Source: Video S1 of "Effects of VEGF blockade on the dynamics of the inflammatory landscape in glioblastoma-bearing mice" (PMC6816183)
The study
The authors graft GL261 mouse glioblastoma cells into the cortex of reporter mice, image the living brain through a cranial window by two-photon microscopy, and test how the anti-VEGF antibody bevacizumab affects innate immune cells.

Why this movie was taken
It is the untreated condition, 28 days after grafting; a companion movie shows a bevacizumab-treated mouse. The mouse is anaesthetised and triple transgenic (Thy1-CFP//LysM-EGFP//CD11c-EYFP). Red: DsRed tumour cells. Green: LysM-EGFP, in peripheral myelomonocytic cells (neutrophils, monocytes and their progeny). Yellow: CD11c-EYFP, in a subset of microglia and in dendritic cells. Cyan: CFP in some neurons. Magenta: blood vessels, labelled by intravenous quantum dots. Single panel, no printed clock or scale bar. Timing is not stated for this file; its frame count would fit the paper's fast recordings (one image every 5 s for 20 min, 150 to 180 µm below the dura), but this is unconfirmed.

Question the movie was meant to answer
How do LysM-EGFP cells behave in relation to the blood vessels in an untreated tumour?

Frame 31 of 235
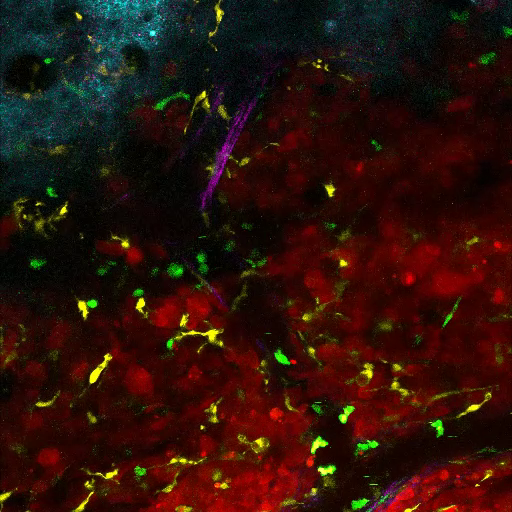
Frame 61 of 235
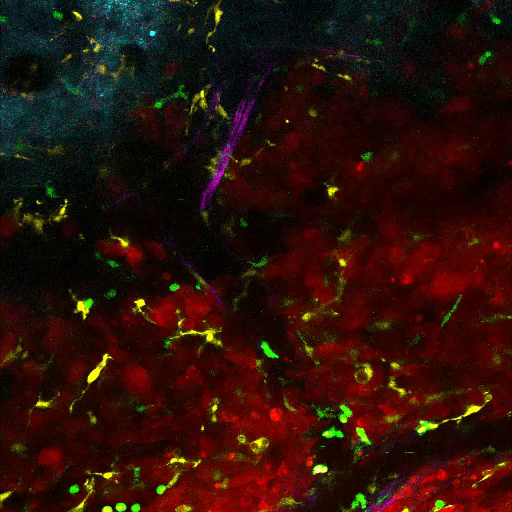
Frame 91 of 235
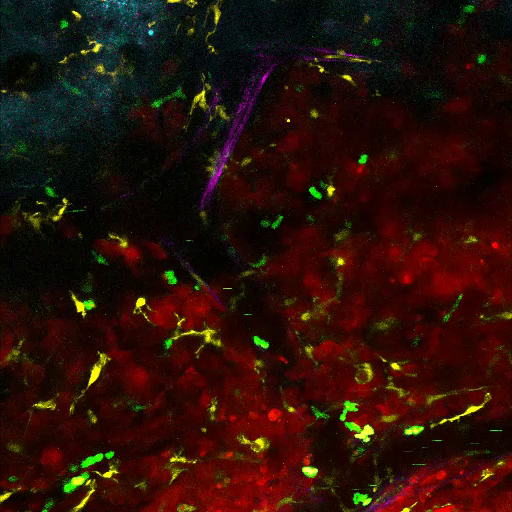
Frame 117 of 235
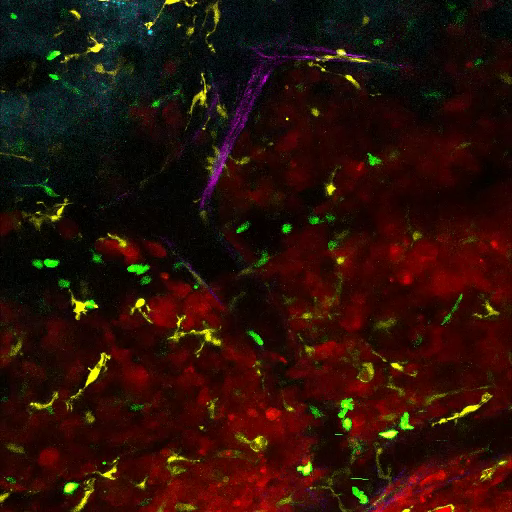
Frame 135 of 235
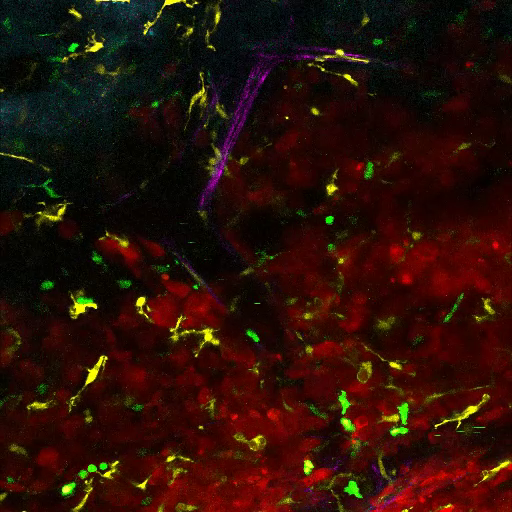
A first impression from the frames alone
Evenly spaced identical EGFP spheres may be one cell sampled several times, not a train of cells. Seen: in several images three or four EGFP spheres of nearly equal size and spacing line up along a vessel (lower tumour near frames 27, 61 and 135; cortical channel near frame 34) and are usually gone in the next distinct image. The notes read these rows as groups of cells and as slowed flow. Inference: if each stored image combines several successive scans or depth planes, for example by maximum projection, one moving cell would be drawn once per scan. Some pulses would then be single cells at intermediate speed. This matters because the pulse and queue interpretation depends on it. The crowd pressed against the arrested cell near frame 91 is irregular and touching, so it fits this explanation less well.

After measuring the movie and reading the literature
One moving cell may be drawn several times
Each image of this brain-tumour movie is very probably a flattened stack of depth scans taken one after another, so some short rows of bright cells in vessels could be one moving cell recorded several times, but the rows are not evenly spaced or identical and no row has been shown to be a single cell.

The question is whether short rows of green leukocytes in tumour vessels are cells in line, or one moving cell recorded several times. The test that would settle it, separating the depth planes behind one image, cannot be run on this file. The two regularity tests that could be run came out against the simplest form of the idea.

The rows are seen. After allowing for every fifth frame being a duplicate, rows appear at frames 27, 33/34, 61 and 135 and at several others. None of 32 linear rows is still in place in the next image. Transient cells lie 8-28 px apart in the same image 1.92 times as often as expected from images a few steps apart (95% 1.62-2.25), strongest in the small lower-left vessel (2.36). But looser pairs at 28-80 px are also in excess (1.34), so cells arrive in bursts too.

The description 'evenly spaced identical' fails. Only 13 of 32 rows have near-equal gaps, against 10.9 by chance. Brightness within rows varies about five times more than for a resting cell. The expected dim-bright-dim passage through depth is found in 12 of 32 rows against 9.9 expected, p=0.26. There is no fixed maximum number. Depth planes could explain unlike brightness; unequal gaps need jerky movement or more than one cell.

The premise is well supported. Fig. S2A matches movie frame 17 and its legend says maximal intensity projection. The fast series spans 150-180 µm every 5 s. Extending this from one matched frame to the whole movie, and supposing planes scanned in turn, is inference. If so, cells at intermediate speed must be drawn more than once. Overlapping discs around the arrested cell and a dashed fast streak fit, without proving it.

I therefore hold that repeated drawing probably contributes to some rows (0.75), that larger groups are mixtures, and that no named row is shown to be one cell (0.4 for any given one). In the bevacizumab movie the close-pair excess is only 1.11 and spacing is not regular. The paper gives traffic rates of 26 and 100 cells/min without saying, in the passages read, how they were counted; a bias there is untested.

Scanner distortion of moving blood cells is known for line scans (PMC6610068). What remains is a caution for this movie: its rows should not be read as queues or slowed flow without the original stacks, nor dismissed as single cells.

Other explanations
1) Real short trains or bursts, with no redrawing needed to explain the rows. For: irregular gaps (13 of 32 regular, as chance), unlike brightness, 28-80 px excess of 1.34, successive arrivals at frames 90-97 and 112-123. Against: if the images are projections, moving members would still be redrawn. About 0.25 as sole explanation.
2) Mixture of a few real cells, some drawn more than once. For: graded, irregular and overlapping rows (frames 97, 121-123). Likeliest for the larger groups, about 0.5; included in the best explanation.
3) Repeated line or frame averaging of one plane. Would give dim ghosts; many row members are near saturation and the legend says maximum projection. About 0.05.
4) Chance alignment. Close-pair ratio 1.92 (1.62-2.25) excludes it for the rows as a class, not for each row. Below 0.05.
5) Duplicate or blended video frames. Duplicates exist, but repeat the whole image. Below 0.02.

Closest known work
Nearest opened: PMC6610068 (passages). Same: in two-photon scanning, a moving blood cell is sampled on successive scans, and scanner speed and direction distort its apparent size and velocity. Differs: lines rather than depth planes, velocity rather than counting. Left as new: only the application to this movie and its counts, not a new principle.
PMC6816183 (source, opened): states projection and stack depth; does not draw the consequence in passages read.
PMC4872227 (opened): same group's earlier study, 3 µm stacks and a 0.1 Hz fast series; no statement found.
PMC3932518 (opened): the group's imaging protocol; none found.
PMC7187339 (opened): motion-artefact review; keywords matched nothing relevant, so this is not a full reading.
PMC9022085, PMC3383695: abstracts only, line-scan velocimetry.

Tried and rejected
Equal spacing: rejected in both movies (13 of 32 and 43 of 155 rows, no more than shuffled). Identical brightness: weak, far short of same-cell control. Per-region shuffles: channel brightness more alike (p 0.02 mean, 0.008 peak), area not (0.10); lower-left not (0.11, 0.32, 0.09); right only area (0.03); uncorrected for nine tests. Fixed maximum: not found. Dim-bright-dim profile: looked strong in a first reading of lower-left rows but fell to p=0.08 there and 0.26 overall with a location-matched null; without that null, triples with brightest middle were 8 of 26 and quads unimodal 4 of 5 (main), 24 of 81 and 9 of 18 (treated). Short-range specificity: not clean, as 28-80 px pairs also exceed expectation. Not run: plane separation, plane number, plane time, cell speed, single-plane control. The first report said the excess vanishes outside one image; one step later is 247 against 217, and 100 against 71 in the lower-left vessel, so a small residue remains. Eight searches found no paper on this exact artefact (33 and the source-group search).

